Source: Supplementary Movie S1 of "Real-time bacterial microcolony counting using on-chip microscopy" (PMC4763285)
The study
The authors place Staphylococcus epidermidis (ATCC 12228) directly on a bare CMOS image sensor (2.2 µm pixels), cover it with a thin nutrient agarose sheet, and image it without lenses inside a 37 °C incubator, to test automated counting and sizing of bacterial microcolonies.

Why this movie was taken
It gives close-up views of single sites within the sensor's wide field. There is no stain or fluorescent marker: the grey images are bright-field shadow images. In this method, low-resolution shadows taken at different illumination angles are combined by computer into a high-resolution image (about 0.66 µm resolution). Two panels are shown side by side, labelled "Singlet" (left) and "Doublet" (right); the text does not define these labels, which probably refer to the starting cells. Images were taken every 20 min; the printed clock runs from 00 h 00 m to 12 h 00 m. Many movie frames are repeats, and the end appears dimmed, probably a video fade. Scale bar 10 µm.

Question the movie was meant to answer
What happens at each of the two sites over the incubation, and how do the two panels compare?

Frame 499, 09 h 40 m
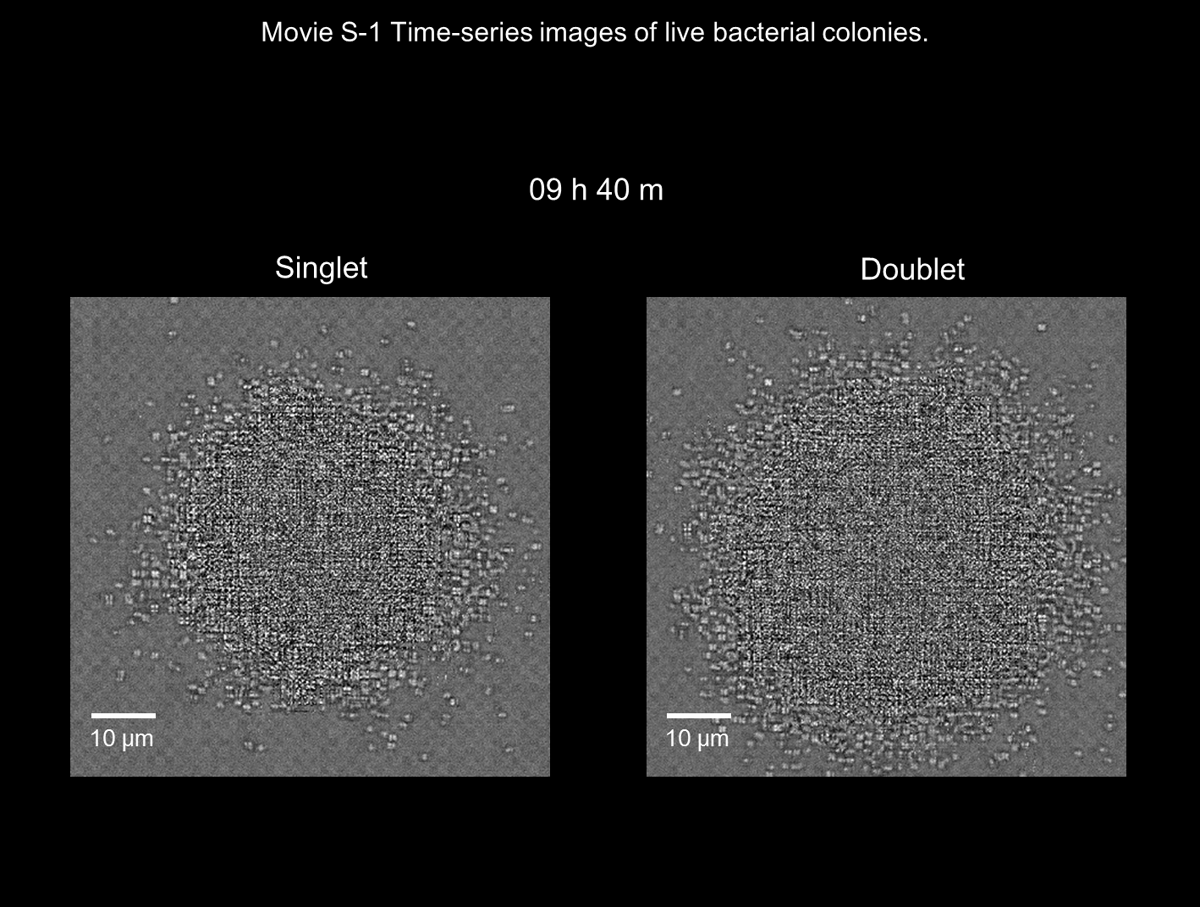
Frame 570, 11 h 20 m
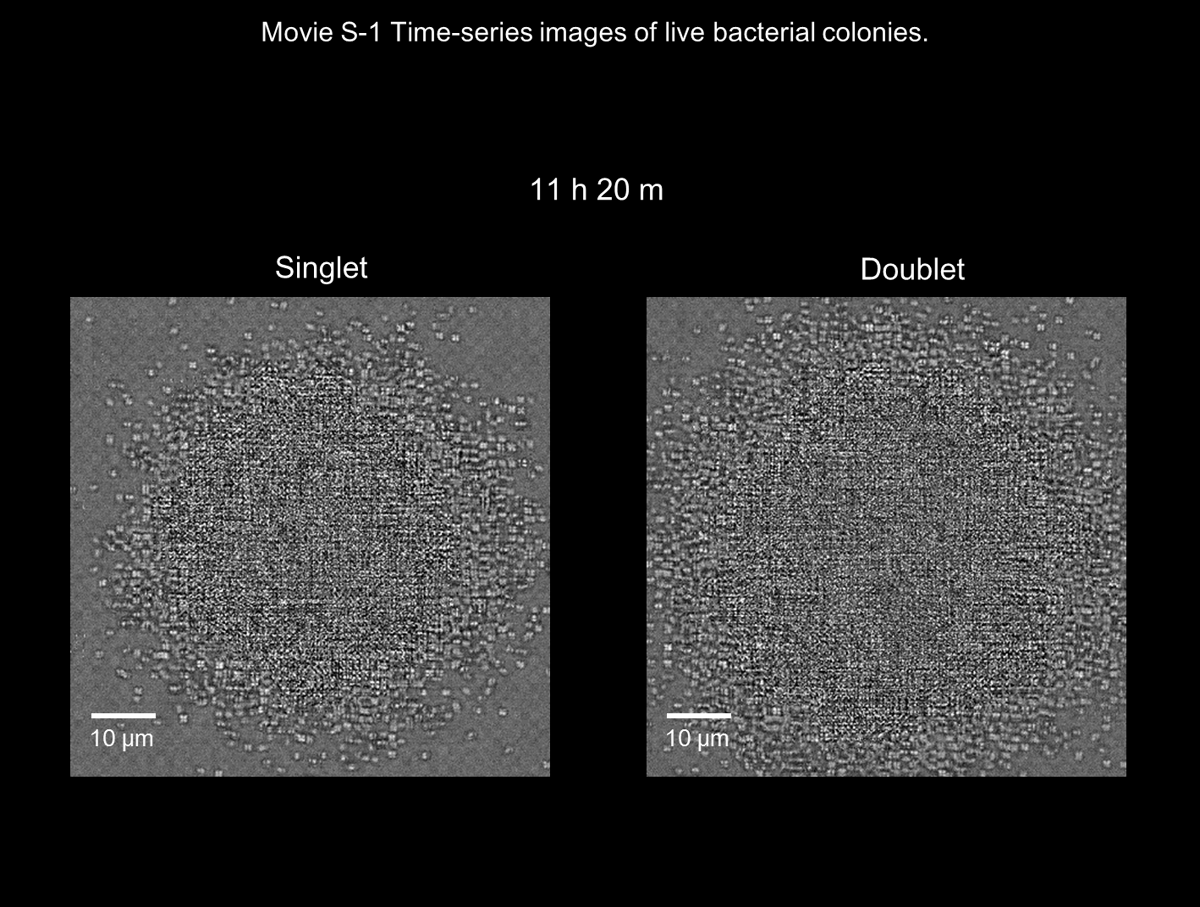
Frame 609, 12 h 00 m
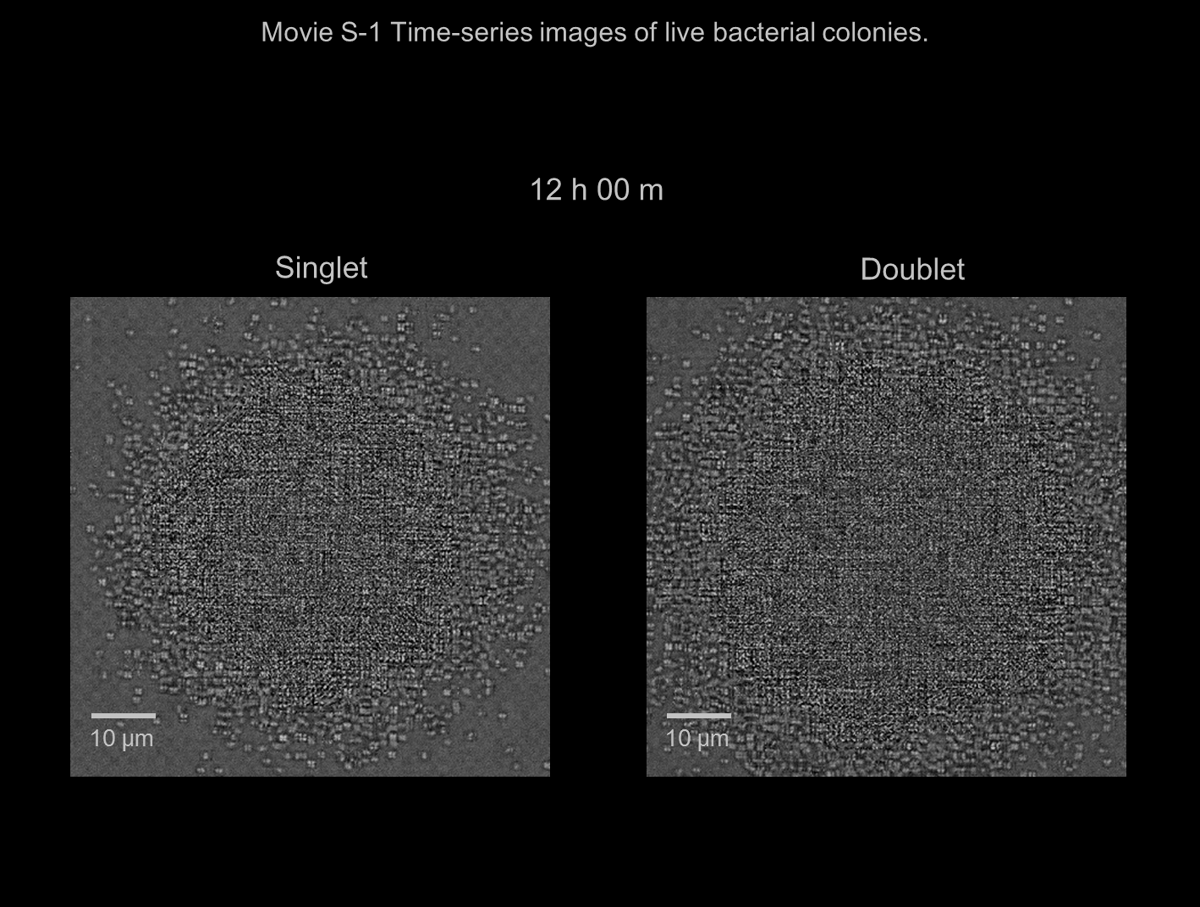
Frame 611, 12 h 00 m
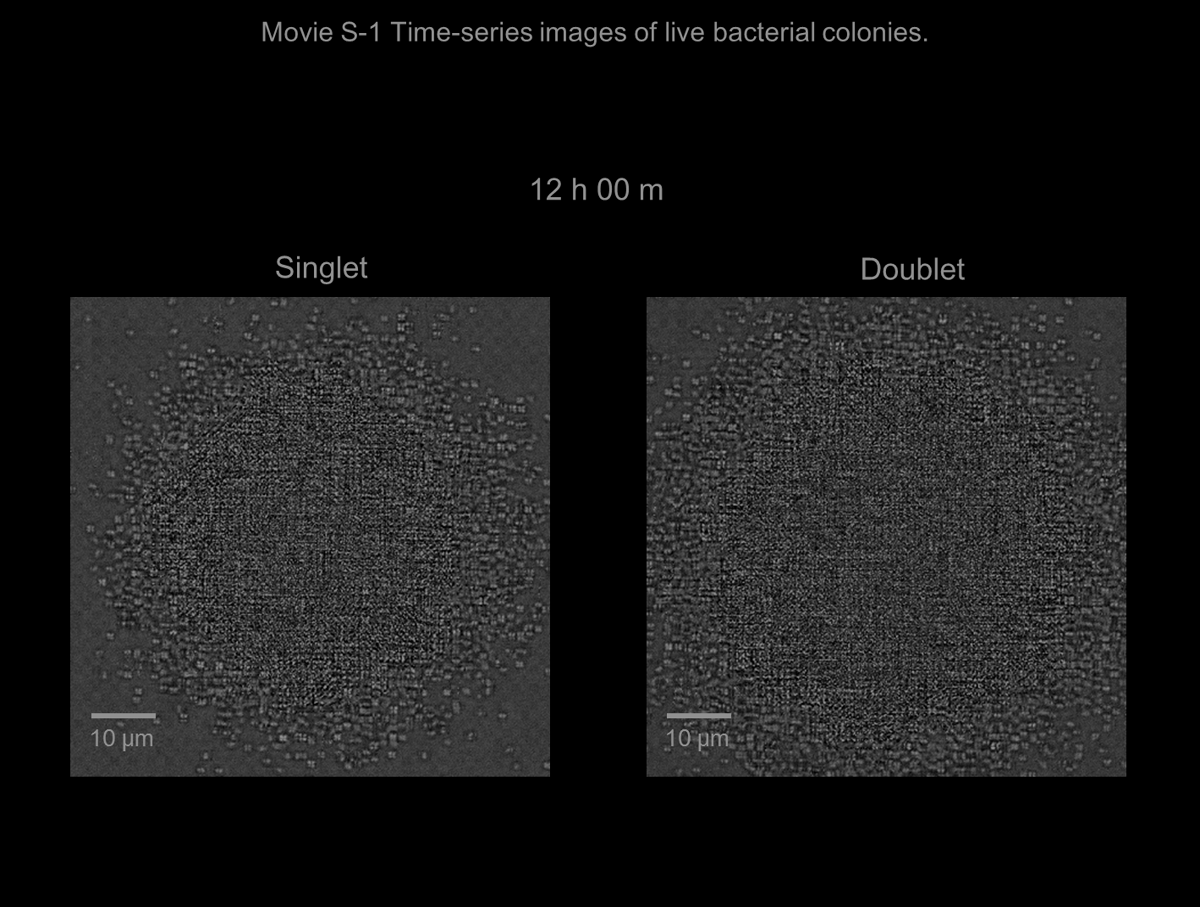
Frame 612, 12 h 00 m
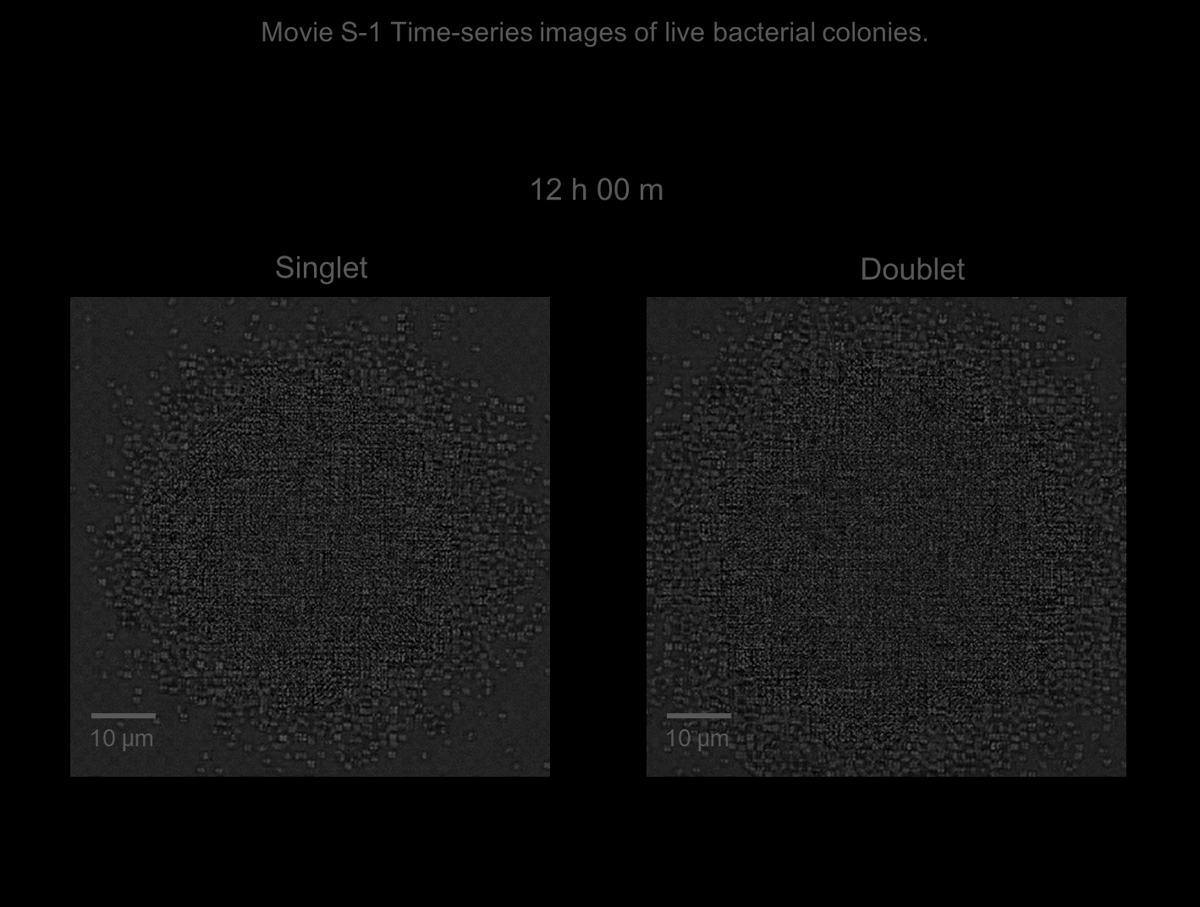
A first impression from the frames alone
Isolated daughters do not build microcolonies as the founders did. Seen: from 09 h 00 m to 12 h 00 m the outermost bodies mostly remain small, one- to few-lobed units. The fringe gains more such units, but no compact outlying patches several micrometres wide appear. A founder first visible at 00 h 40 m had become a cluster about 4-5 µm long by 03 h 00 m and a patch about 9 µm across by 04 h 40 m. Inference: these uncrowded cells act as an internal control. If they are the same cells throughout, their growth has slowed even without dense neighbours, pointing to shortage, waste or acid, or a physiological change reaching beyond the core. If they keep dividing, their daughters must now separate and disperse instead of clustering. Either would be a real change in behaviour, and the notes do not separate them.

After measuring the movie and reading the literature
Most late outlying bodies grow slowly
Around two staphylococcus colonies, most small bodies that appear outside the colony late in the movie stay where they are and grow much more slowly than the founders did; why is untested, and an ageing shared culture is only the likeliest reason.

A founder on this chip becomes a compact patch within hours. The first reader noticed that separate bodies around the mature colonies do not, and asked whether they had slowed or were scattering their daughters.

Two limits come first. The cause cannot be tested in these files, and the observation has exceptions: of 28 isolated bodies at 12:00 that had been in place at least 80 min, 25 are at most 5.6 µm² but 3 reach 10.9-13.6 µm², and loose groups form.

The main pattern holds. Small bodies at least 5 µm out occupy the same spot 20 min later in 96-100% of cases, against 7-9% for random spots. Size-matched founders (3) grow at about 1.5 doublings per hour in footprint; satellites starting at 08:20-09:00, 09:20-10:00 and 10:20-10:40 have medians of 0.64 (n=18), 0.46 (n=18) and 0.12 (n=11). Founder patches scaled into late images were measured at 1.2-1.8 in 9 of 9 trials, so founder-like growth could have been seen, apart from stacking in depth. A fixed-window measurement gave higher late growth, but it counts arriving neighbours.

Slowing is better supported than dispersal. New units are no nearer to existing satellites than chance, though scattering beyond about 3 µm is not excluded. Merging with the colony removes many bodies from the earlier bins (24 of 48), but only 2 of 18 from the last, where growth is lowest.

A culture-wide slowdown is the likeliest cause, at about 55%. The singlet radius slows from about 6 to 2 µm/h, colonies in Movie S2 decelerate, Fig. 4a bends over, and farther bodies do no better than nearer ones. Two early satellites, one per panel, still grew like founders. Timing speaks against it: satellites are already slow at 08:20-09:00, and perhaps at 07:20, while the colony edge is still at its fastest. That leaves room for a lag or altered state in the shed cells. Shortage, oxygen, acid and cell state were not measured; that the bodies were shed by the colony is also inferred.

The paper plots the colony slowdown and shows the halo, without discussing either; all four figures were viewed, the supplementary figures were not available. Ejection of cells in this species is known as darting. What remains new is a small one: a growth comparison of outlying bodies with founders at two sites. Fresh cells placed on used agarose would decide between medium and cell state.

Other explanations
1) A cell-intrinsic slow or dormant state, or lag after ejection, separate from the medium: about 15%. For: satellites slow before the colony edge does (above). Against: 2 of 2 clean early satellites grew like founders; no state marker, so untested.
2) Full-rate division with daughters dispersing: about 12%. For: nearby unit counts rise. Against: new units are no nearer existing satellites than rotated nulls (within 3 µm 0.05 vs 0.09, n=56, 05:00-08:00; 0.33 vs 0.32, n=244; 0.56 vs 0.59, n=161); singlet units beyond 5 µm fall from 38 (09:20) to 22 (12:00), partly because the colony engulfs them. Dispersal beyond about 3 µm is not excluded.
3) Imaging: about 12%. Lobed stamps, focus set on a plane, and daughters stacking in depth would be missed. Inserted founders are recovered late (9 of 9), but insertion does not test depth.
4) Fast growers lost by merging with the colony: about 6% as main cause. 24 of 48 starts at 08:20-09:00 and 11 of 39 at 09:20-10:00 ended so, biasing those bins downwards; only 2 of 18 at 10:20-10:40, where growth is lowest.

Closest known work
Nearest: PMC5501909 (opened at passages), review of staphylococcal motility: darting in S. epidermidis, growth ejects cells a short distance from a microcolony and the process repeats. Same species and similar look; the passages read say nothing on later growth of ejected cells. Left as new: only the size-matched growth comparison of outlying bodies with founders at two sites. PMC11323471 (opened at passages): S. epidermidis surface dispersal on mucin soft agar, cites darting; plate scale. PMC4850448 (opened at passages): S. aureus carried passively by water on soft agar. PMC6411370 (opened at passages): modelled E. coli colony on hard agar, nutrient at the periphery near bulk level; differs from a slowdown reaching outlying bodies. PMC8426923 (opened at passages): S. aureus microcolonies on agarose pads. PMC12106844 (not opened; search abstract): vertical slowdown while radial growth stays linear. PMC4763285: source.

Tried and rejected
Fixed 3.5-µm windows: gave higher late growth (median log2 change 1.50 after 80 min for 09:00-09:40, n=5; 1.56 for 10:00-10:40, n=3), against slowing; set aside because arriving neighbours count as growth, though some could be daughters. Pooled non-independent windows: 1.53 (4:40-6:20, n=4), -0.22 (n=3), 0.48, 0.50, 0.15; same direction, replaced by unique bodies. Centroid linking breaks at merges. Birth clustering: no excess. Doublet colony radius late on is cut by the panel edge. A static speck in the singlet from 00:20 was left out; debris, pixel defect or non-growing cell not separated.

